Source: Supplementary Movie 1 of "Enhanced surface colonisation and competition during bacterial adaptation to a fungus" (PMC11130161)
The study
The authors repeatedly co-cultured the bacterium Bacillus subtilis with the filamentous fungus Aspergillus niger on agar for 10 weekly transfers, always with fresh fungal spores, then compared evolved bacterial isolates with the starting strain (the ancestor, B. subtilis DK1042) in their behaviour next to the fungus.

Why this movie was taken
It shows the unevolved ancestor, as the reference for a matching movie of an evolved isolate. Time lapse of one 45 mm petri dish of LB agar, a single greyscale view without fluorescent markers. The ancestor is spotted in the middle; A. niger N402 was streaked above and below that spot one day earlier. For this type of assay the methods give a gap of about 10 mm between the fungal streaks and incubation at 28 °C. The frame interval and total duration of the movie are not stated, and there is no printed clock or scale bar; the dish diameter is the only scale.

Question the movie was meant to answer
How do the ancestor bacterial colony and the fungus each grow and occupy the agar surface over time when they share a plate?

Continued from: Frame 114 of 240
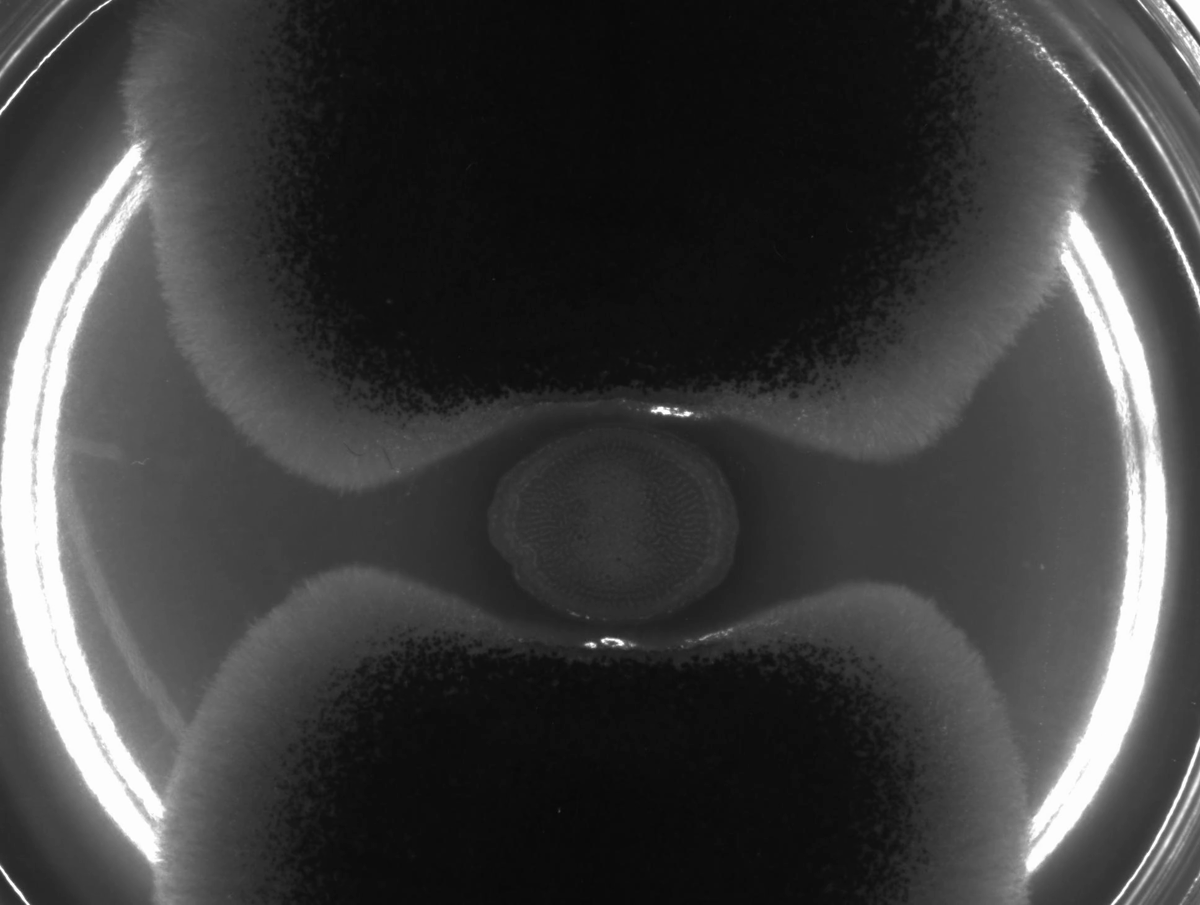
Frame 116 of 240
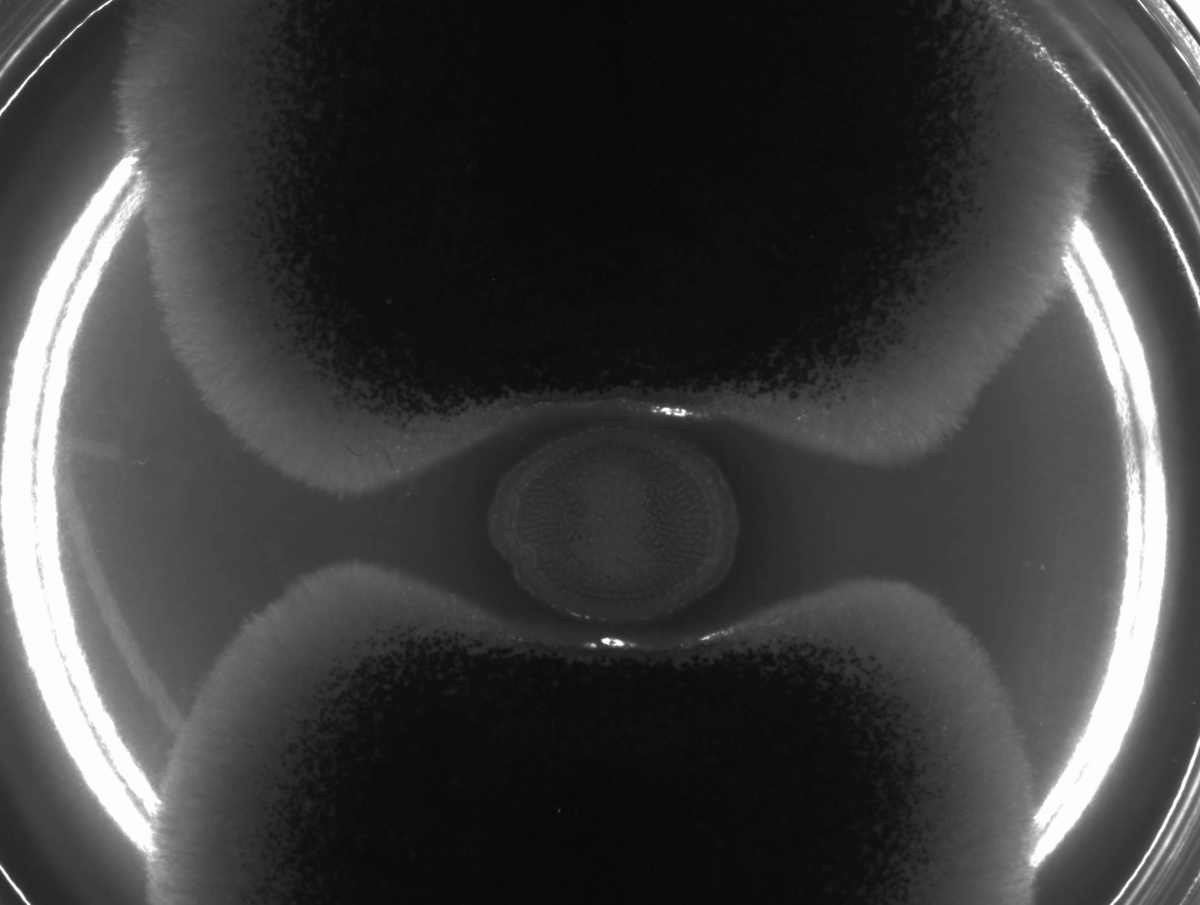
*A. niger* keeps closing the corridors on either side of *B. subtilis* at an unchanged pace. Opposing shoulders each gained roughly 0.15 mm, narrowing the gaps from about 2.9 to 2.6 mm and from 4.6 to 4.4 mm, while the flanks gained 0.2–0.25 mm. Tips approaching each other still do not visibly slow, so neither the neighbouring mycelium nor bacterial products measurably restrain them there. The short front facing the colony's centre stays arrested, so restraint remains local, still consistent with a diffusible inhibitor or nutrient depletion near the bacteria.

*B. subtilis* shows no measurable expansion and keeps its lobe and radial dimples, remaining a sessile colony. A haze briefly veiled one corridor, the colony and both mycelia, then cleared within a frame to bare agar. That again fits lid condensation, and no bacterial film was left behind.

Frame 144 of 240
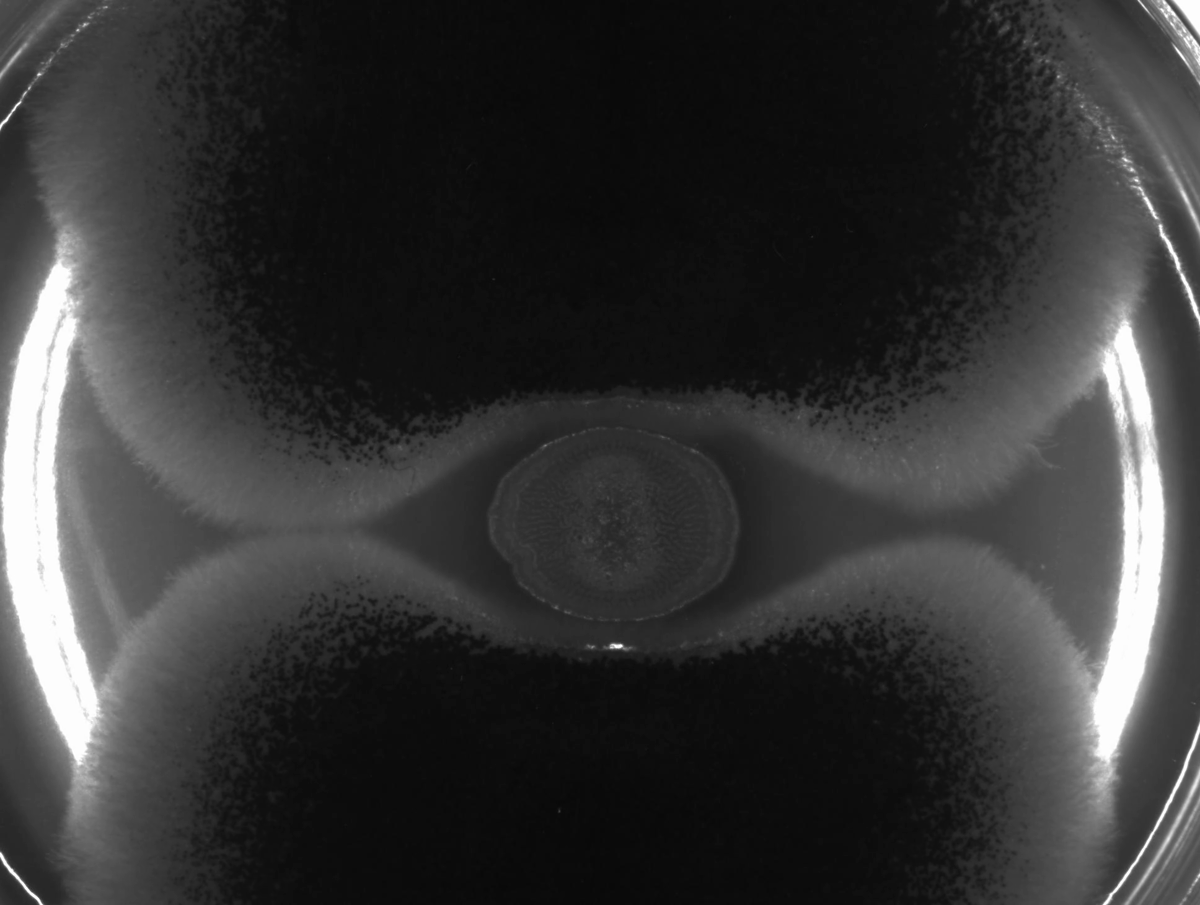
*A. niger* has almost sealed *B. subtilis* into a lens-shaped pocket, its dense mycelium going around the colony rather than over it. On one side the opposing shoulders have narrowed the corridor from about 2.6 mm to a thin seam of a few tenths of a millimetre or less. The other corridor shrank from about 4.4 to 1.1 mm. Closure slowed over the last millimetre and the facing fronts flattened, so approaching tips now do restrain one another at close range. The hyphae are probably depleting shared nutrients or sensing each other's by-products. Whether they have met or fused is not resolvable.

Flanks far from the bacteria gained about 3 mm, with conidiation following behind. The dense front facing the colony's centre has not moved, and its glossy border is almost gone. However, the faint pale fringe ahead of it crossed the last millimetre or so of dark agar and now reaches the colony's edge on both facing sides, while the halo beside the open corridors stays dark. Sparse hyphae slipping under the restraint, or fungal turbidity overrunning the cleared zone, would both look like this.

*B. subtilis* stays near 9.3 by 7.3 mm, now outlined by a nearly continuous line of bright grains that began on the sides facing the fungus. That could be a wrinkled or drying matrix edge, or a precipitate where products of the two meet. Its centre has become coarser, more speckled and slightly darker, probably through matrix reorganisation or local cell death.

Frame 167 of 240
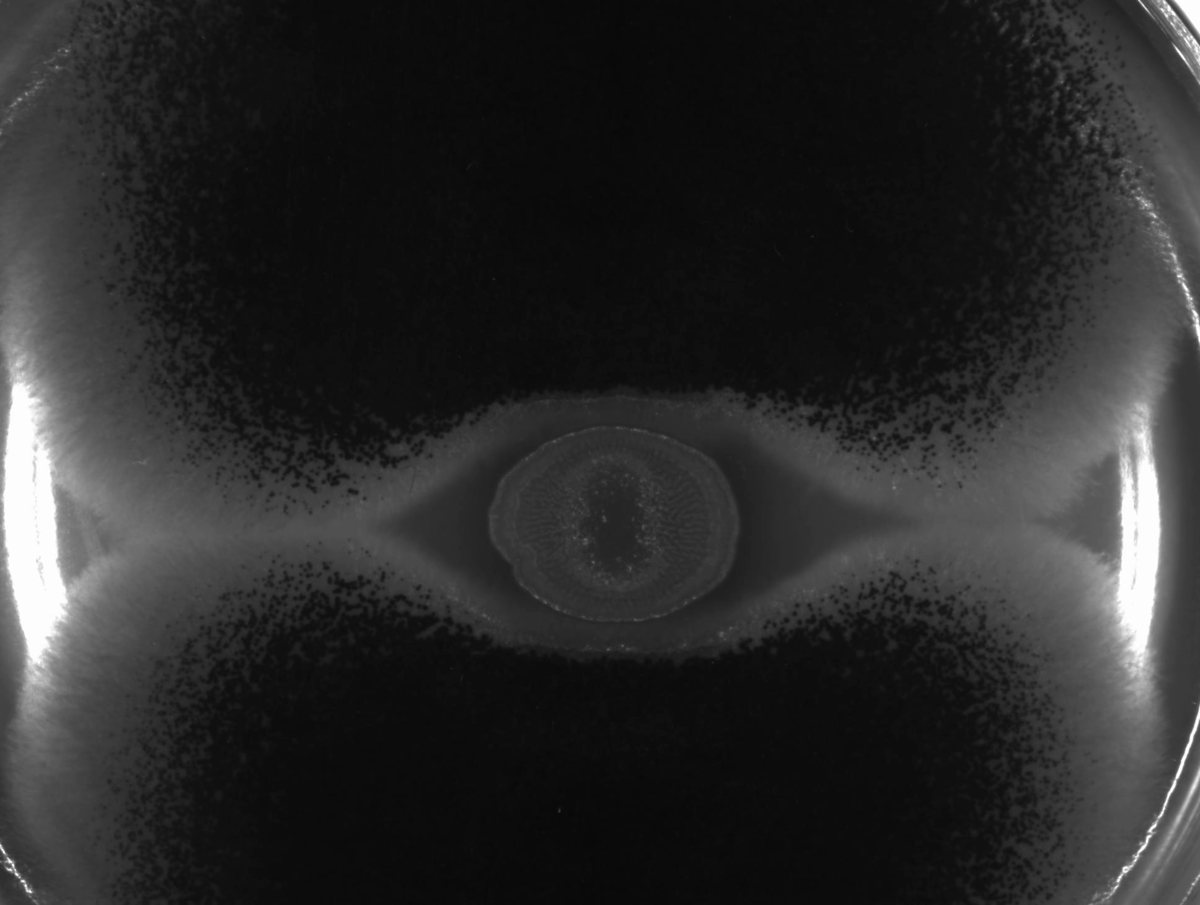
*A. niger* has now enclosed *B. subtilis*: both corridors have closed, the narrower one first and the other near the end of this interval. After meeting, the two mycelia zipped together almost entirely toward the dish rim, by about 4–5 mm on the side that closed first. The inner corners of the pocket barely moved and stay roughly 4–6 mm from the colony. This one-sided closure argues against general exhaustion of the fungus and fits an inhibitor, or a nutrient-depleted zone, around the bacteria. Whether hyphae fused at the seams is not resolvable. Conidiation follows toward the seams, and the flanks are reaching the dish edge.

*B. subtilis* keeps its outline, but its centre changed: the speckled middle became a darker oval, about 2 by 4 mm and ringed by bright grains. Fewer scattering cells probably remain there, through lysis or thinning of the starved, oldest part, though sporulation or a wetter matrix could contribute. The glossy border has all but vanished, yet the facing hyphae remain arrested.

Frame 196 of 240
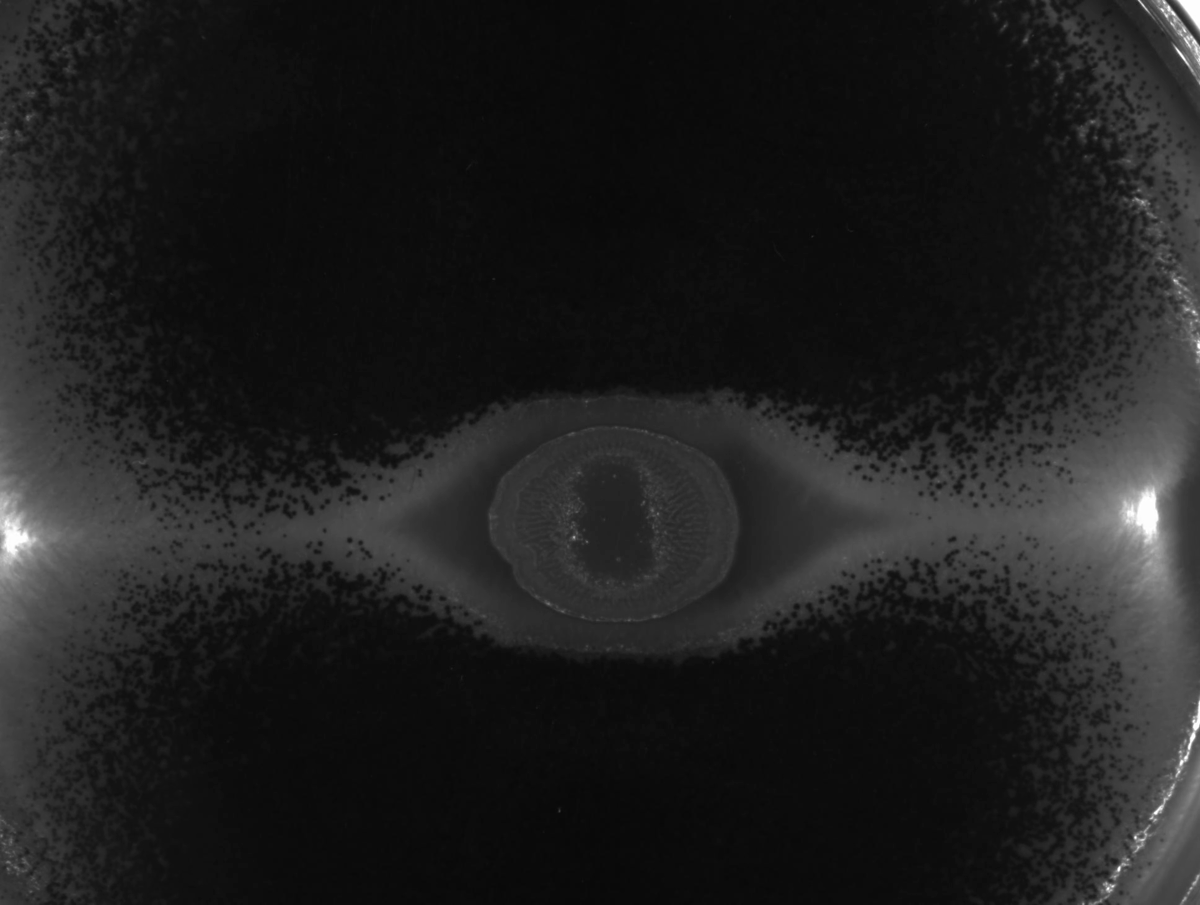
*A. niger* has run out of new ground everywhere except beside the bacteria, and is shifting from expansion to spore production. The last open wedges at both ends of the seam filled early in the interval; afterwards the glare from the agar's curved edge kept shrinking, probably as mycelium covered the glossy surface. With tips reaching the rim, conidiation advanced about 2–3 mm into the flanks and narrowed the pale zone. Scattered conidiophores also appeared along and within the seams, so meeting the other mycelium does not prevent development there.

The pocket's inner corners closed only slowly, by about half a millimetre on one side and about 1 mm on the other, and the dense front facing the colony's centre remains arrested, so restraint near *B. subtilis* outlasts fungal colonisation of the rest of the plate.

The *B. subtilis* outline is unchanged, but its dark centre widened to roughly 3 by 5 mm and became sharper-edged, with bright grains mostly along its flanks. This outward spread favours progressive lysis or thinning of older, starved cells, though sporulation or matrix wetting remains possible.

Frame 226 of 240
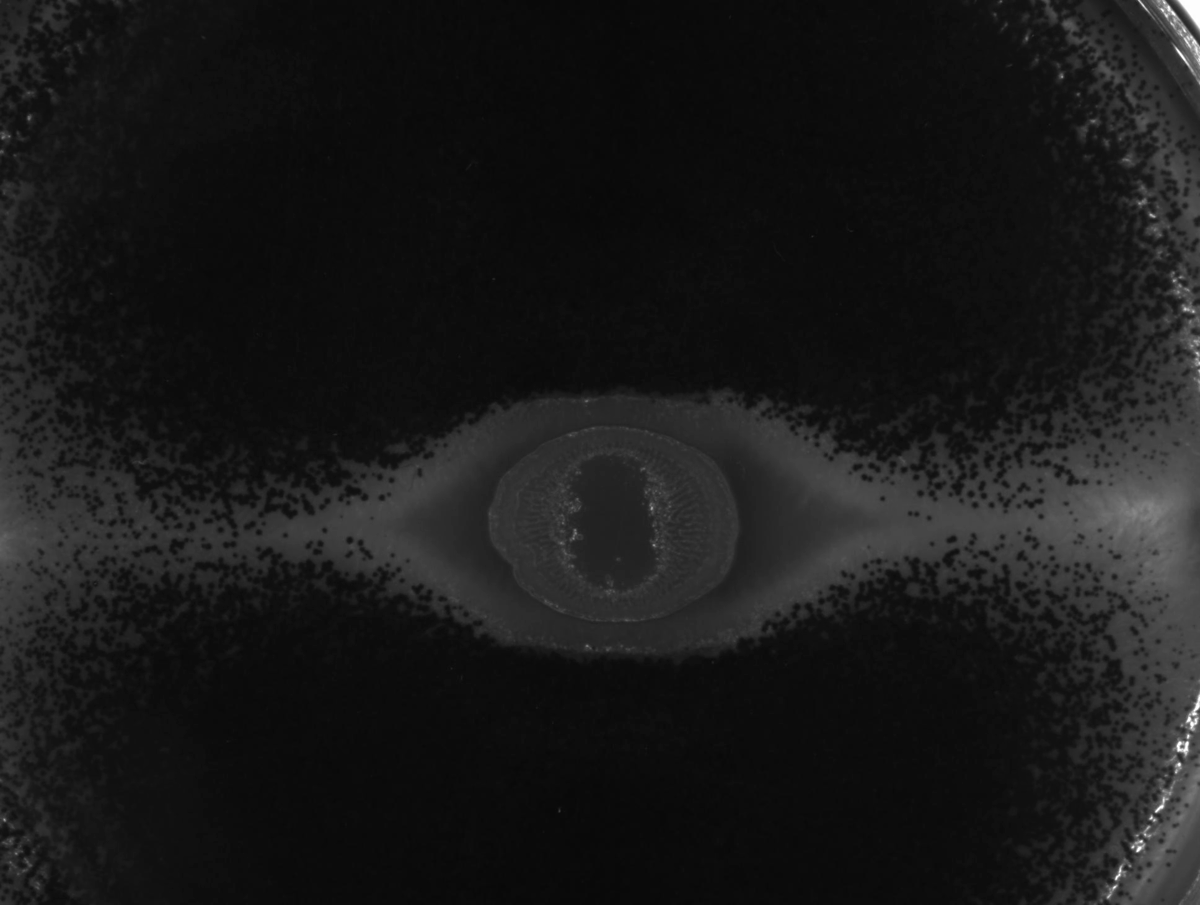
*A. niger* is now maturing spores on ground it already holds, rather than expanding. Dark conidiophores filled much of the remaining pale flank out to the edge of view, quickly at first and then more slowly, and became a little denser in the seams. The glare at the seam ends faded early, as expected if aerial mycelium roughened the glossy agar edge, though drying could do the same.

The pale margin lining the pocket, 1–2 mm wide at its corners, gained few conidiophores although its hyphae are older than the newly sporulating ones near the rim. Hyphal age alone, which I suggested earlier, therefore cannot set where spores form. Bacterial products or local depletion probably restrain development there as well as extension. The pocket itself barely changed.

The *B. subtilis* outline is also static. Its dark centre, still about 3 by 5 mm, widened only slightly but now has a sharper, scalloped edge, so the presumed lysis or thinning is slowing near the dimpled zone.

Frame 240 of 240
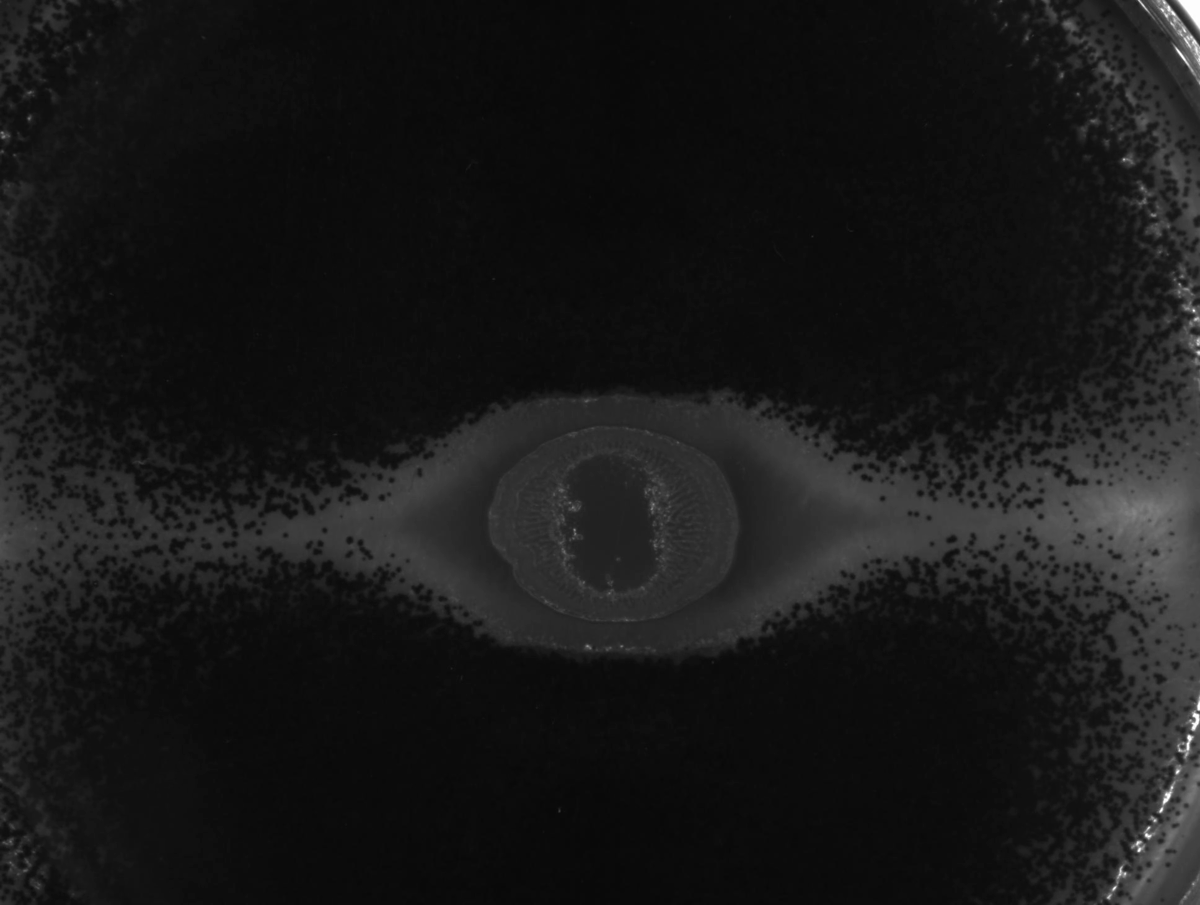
The shared plate has settled into a near-stationary standoff: *A. niger* still adds a few spore heads, but neither organism visibly takes new ground. Scattered dark conidiophores became slightly more numerous and darker in the pale flanks near the rim, a slow continuation of earlier maturation. The pale margin lining the pocket gained almost none, so development there remains restrained along with extension.

*B. subtilis* keeps its roughly 9.3 by 7.3 mm outline, and its dark centre no longer measurably widens. The presumed lysis or thinning has therefore stalled, perhaps because the remaining cells are dormant or matrix-protected; the movie cannot show whether they are alive.

Overall, the ancestor holds a small sessile colony in a pocket free of dense or sporulating mycelium, while the fungus occupies nearly everything else. The pocket may not be wholly fungus-free: the thin pale fringe still fills the strip between the arrested fronts and the colony, without conidiophores. Persistent restraint without bacterial spread fits diffusible inhibitors such as lipopeptides, but local depletion is not excluded. Without single-species plates, the movie also cannot show whether the fungus limited the colony's size.

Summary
*Aspergillus niger* takes ground by hyphal tip extension and later converts it into spore-bearing mycelium, while *Bacillus subtilis* thickens and slowly widens as a sessile colony. The frame interval is unknown, so times are frame numbers. By frame 31 the fungus was conidiating, the agar ahead of it had begun to pale except in a dark halo around the bacteria, and its fronts facing them had slowed before contact. By frame 90 those dense central fronts had essentially stopped, about 1 mm from the colony, while the flanks kept growing. The shoulders then grew around the bacteria (frames 92–144), and the two mycelia had closed both corridors by frame 167, leaving a lens-shaped pocket. Between about frames 108 and 140 a faint pale fringe crossed the central gap and reached the colony's edge, which became lined with bright grains. Later change was mostly conidiation, reaching a near-standoff by frame 240. The colony grew from 5–6 mm to about 9.3 by 7.3 mm by frame 114, then held its outline while its centre darkened. Repeated brief haze resembling bacterial spread (most clearly frames 90–115) kept the same straight-edged outline, lay over the mycelium and cleared to bare agar, so it was most likely lid condensation. Local restraint fits diffusible bacterial inhibitors such as lipopeptides, or nutrient depletion.

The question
The movie answers clearly how each partner occupies the agar, but only partly how they influence each other. The fungus colonises nearly the whole plate with dense mycelium, except a pocket around the bacteria. The ancestor stays a small, sessile colony that neither spreads through the open corridors nor is overgrown. Frames 1, 90, 114, 167 and 240 show this (ignoring the haze in frame 90); frames 31 and 61 show restraint beginning without contact. In the matching movie, the evolved isolate spreads through both corridors, reaching roughly 36 mm across by frame 120, and the two mycelia never close around it; its fungal streaks start narrower, so the two plates are not perfectly matched. The ancestor's small size is thus not fixed by this type of plate alone. Real rates cannot be given without a frame interval. Nor can the movie identify the inhibitor, or show whether the fungus limits the ancestor's expansion, because there is no bacteria-only plate.

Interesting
1. The colony's centre darkens from about frame 144 to 212, then nearly stalls, ringed by bright grains. Older cells may be lysing or thinning; sporulation or matrix wetting could look similar. The change is certain, its cause uncertain. Test with live/dead staining, a sporulation reporter, spore counts and bacteria-only plates.

2. The agar pales outward from the fungus but stays dark around the bacteria, and after frame 108 a pale fringe crosses that dark strip. Fungal acid meeting bacterial products is one guess: in *Penicillium hordei*, acid precipitates *B. subtilis* lipopeptides as white lines in agar [PMC12516960]. Sparse hyphae could make the fringe instead. The changes are clear, their chemistry unknown; test with pH-indicator agar, microscopy of the strip and mass spectrometry imaging.

3. The pocket's corner margins remain nearly spore-free while newer mycelium near the rim conidiates. Bacterial products or depletion may restrain development, but spores lie close to the arrested central fronts, nearer the bacteria. Those may have matured before inhibition built up. Confidence is moderate; test with a conidiation reporter, surfactin and plipastatin mutants, and nutrient supplementation.

4. A glossy border forms along the restrained fronts by frame 61, then fades while the arrest persists. It may be surfactin-bearing fluid or fungal exudate, and is not needed continuously to maintain arrest. Its composition is a guess; test with surfactin mutants and surface profiling.

